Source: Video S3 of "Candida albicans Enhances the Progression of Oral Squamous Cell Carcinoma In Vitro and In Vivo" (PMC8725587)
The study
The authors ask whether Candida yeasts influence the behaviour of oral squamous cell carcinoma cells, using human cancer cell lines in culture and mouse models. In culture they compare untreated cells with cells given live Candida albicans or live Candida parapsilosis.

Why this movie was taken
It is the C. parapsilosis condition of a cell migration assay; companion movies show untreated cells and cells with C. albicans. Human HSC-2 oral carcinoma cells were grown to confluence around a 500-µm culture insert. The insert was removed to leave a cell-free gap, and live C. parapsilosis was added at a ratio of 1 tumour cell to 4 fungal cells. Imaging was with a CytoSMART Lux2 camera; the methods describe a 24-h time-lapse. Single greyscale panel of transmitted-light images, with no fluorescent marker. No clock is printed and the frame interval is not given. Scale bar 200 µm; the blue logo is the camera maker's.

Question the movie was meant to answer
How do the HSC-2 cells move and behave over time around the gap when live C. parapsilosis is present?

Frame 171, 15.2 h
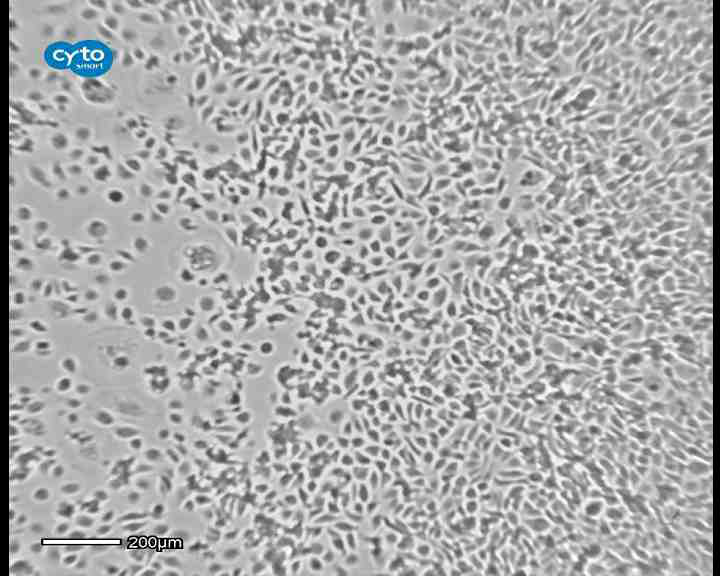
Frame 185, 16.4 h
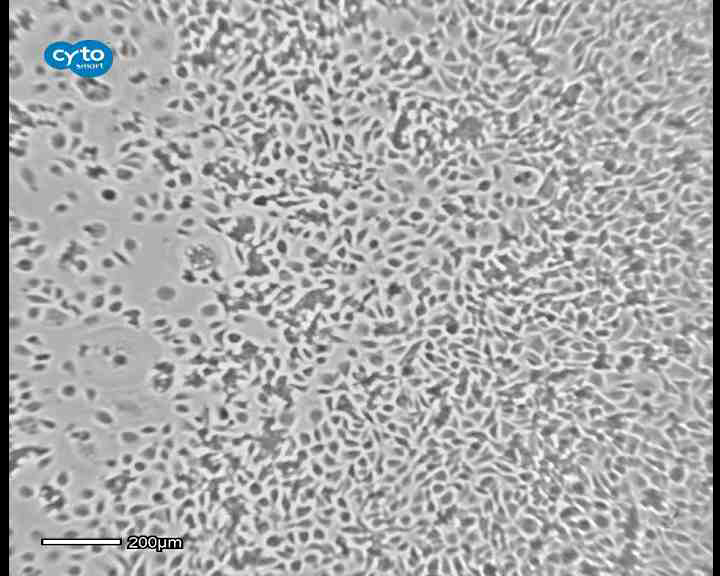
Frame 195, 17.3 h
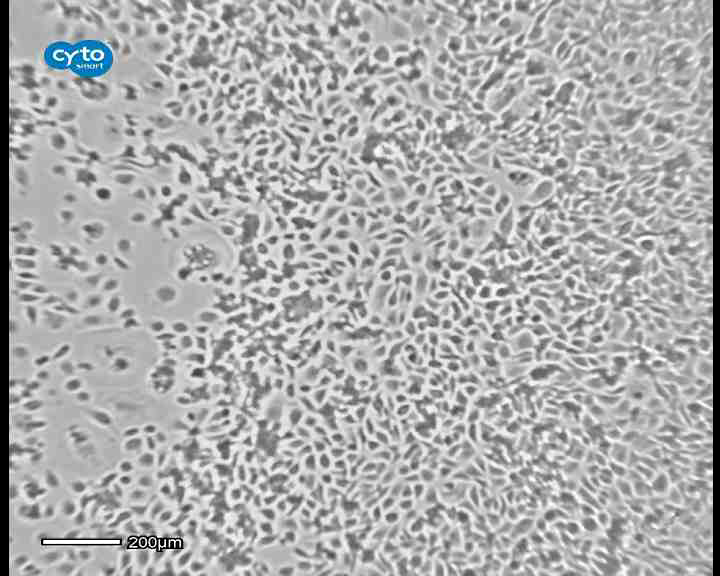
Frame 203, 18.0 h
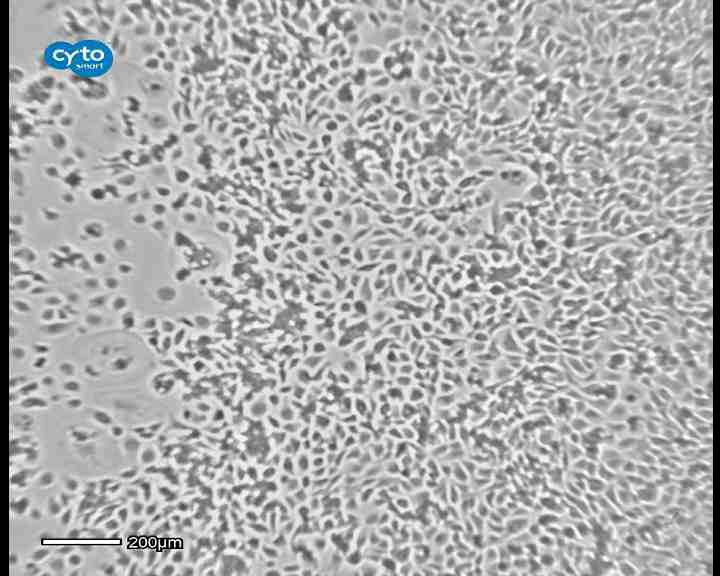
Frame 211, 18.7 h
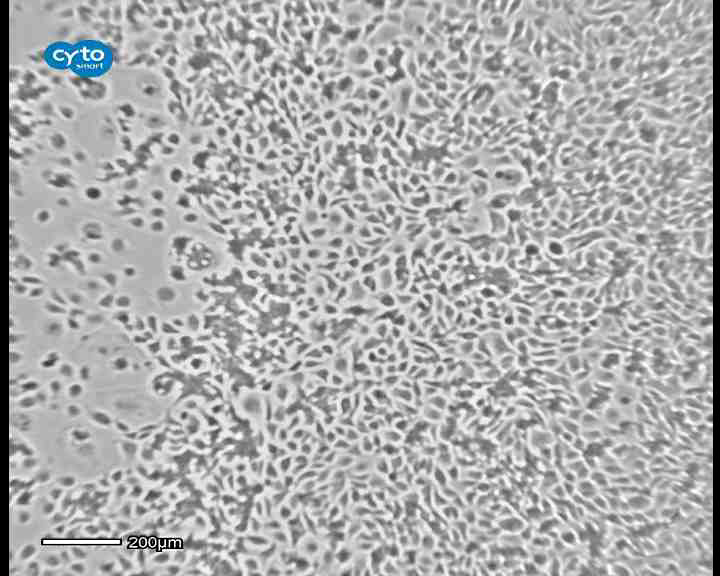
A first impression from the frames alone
The tumour layer changes from separate dark cells into linked smooth dark patches with bright holes, and the patches spread. Seen: from about 15 h, cells with individual bright outlines give way to smooth dark areas in which cell borders cannot be followed. By 22.5-24 h some are a few hundred micrometres across and contain bright rounded or elongated spots. Single patches reshape within tens of minutes, but their total extent grows. According to the notes, the untreated layer shows almost none. Inference: yeast-form microcolonies between or on cells, tight tumour-cell compaction that removes the phase halos, multilayering, or fusion into syncytia could each explain this. Fast reshaping with slow net growth could mean a slowly growing material being kneaded by a moving cell layer. Established: C. parapsilosis can grow without filaments, so missing filaments do not exclude yeast.

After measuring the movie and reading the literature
Dark patches among cancer cells are probably yeast
In a culture of mouth-cancer cells with the yeast Candida parapsilosis, smooth dark patches appear and roughly double in area in the last third of the film; they are probably clumps of yeast, but whether they enlarge by yeast growth or by yeast being pushed together is not settled.

Two tests limit this report. No fungal stain exists, so the identity of the patches is inferred. And when clusters were followed forward without knowing their fate, they did not grow or pack together as I had expected.

What is seen is firm for this one movie. Irregular dark patches rise from 15,871 px at frame 171 to 33,198 px at frame 270, from 45 components to 69. The untreated movie has 1-5 components in 10 of 10 frames. The contrast holds at four thresholds, and the control loses more sharpness than this movie. There are no splices. Printed clocks in the companion movies and 218 distinct images here suggest nearer 18 h than 24 h.

The likeliest material is yeast. The gap carries many small particles that the control gap nearly lacks, and the advancing margins pick these up into clusters. At least two patches can be followed from clusters of units smaller than tumour cells. Dense untreated sheets do not look like this. Against it, a random set of 12 back-traces gave one clear beaded origin, and patches have the same grey level as tumour cell bodies. Tumour-cell compaction provoked by yeast therefore stays open at about one in ten.

How the patches enlarge is unresolved. Particles on the cell-free floor hardly grow: a median of 9% over 40 captures in 45 surviving tracks of 159, and a flat area per unit surface. The method would have seen doubling. Rings followed back from 56 late patches showed compaction without added dark area, but those patches were chosen because they ended as patches. Rings followed forward from 39 early clusters showed compact area rising in only 23 and total dark area in 15, while control rings rose more. Patches therefore form and dissolve or move between places, or tracking drifts; neither gathering nor steady growth is shown. Growth on contact with tumour cells, settling and stacking are untested.

The source paper uses this movie only for detached cells and does not show or describe the patches in the passages and figures examined. C. parapsilosis clumps on gingival cells are already published, as is particle clearing by migrating cells. What is left as new is a time course of such clumps in a moving carcinoma sheet. The practical lesson is modest: in late frames of this arm, dark area should not be counted as tumour cells. Labelled yeast and membrane, imaged in depth, would decide.

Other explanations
1. Tumour-cell compaction or multilayering that hides borders: about 10%. For: same grey level as cell bodies; most of 12 random back-traces do not show a beaded origin. Against: the dense untreated sheet has 1-5 components in 10 of 10 frames. But the control shows density alone is not enough, not that yeast cannot induce compaction.
2. Tumour-cell fusion: about 2%. Large flat cells exist from the start and stay distinct; patches are ragged and nuclei cannot be resolved.
3. Dead cells or debris held together, with or without yeast: about 5%. No viability dye; control debris is scattered round bodies.
4. Focus or compression artefact: about 1%.
Within the fungal reading, growth only on contact with tumour cells, late settling from the medium and stacking in z all remain open. The bright holes are unexplained: halo or tumour-cell parts are both possible.

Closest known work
PMC2862961 (opened at matched passages), the nearest: C. parapsilosis forms clumps on gingival epithelial monolayers at 6 h, same at 24 h by data not shown, and recovered yeast fall with contact. Same: yeast clumps on oral epithelial cells. Differs: fixed stained endpoints, normal cells, some filaments. Left as new: only the time course in a moving carcinoma sheet.
PMC5691206 (opened at matched passages): spreading cell aggregates clear microparticles and hold them in peripheral cells. Same: a moving sheet collects particles. Differs: beads, uptake.
PMC5360698 (opened at matched passages): C. parapsilosis non-hyphal and nearly inert on intestinal epithelial cells.
PMC8125073 (opened at matched passages): mild oral epithelial response; no clump imaging in the passages read.
PMC4238376 (abstract only): live video of macrophage uptake.

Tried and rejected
Packing inside the sheet as the main cause: proposed from a check, not upheld by the forward test (39 clusters), so withdrawn as the favoured mechanism. Back-tracing as proof of yeast origin: 1 of 12 random patches clear, so used only as examples. Doubling time from the patch curve: not claimed, since area rises by merging too. Wide fixed gap window: contaminated by tumour cells; replaced by a cell-free mask. Grey level as a fungal marker: fails. 'Seam first': true by amount, but right-sheet components are already present at frame 138. Estimate that gap density could supply over half the final area: dropped as support, because blur inflates single-particle area.

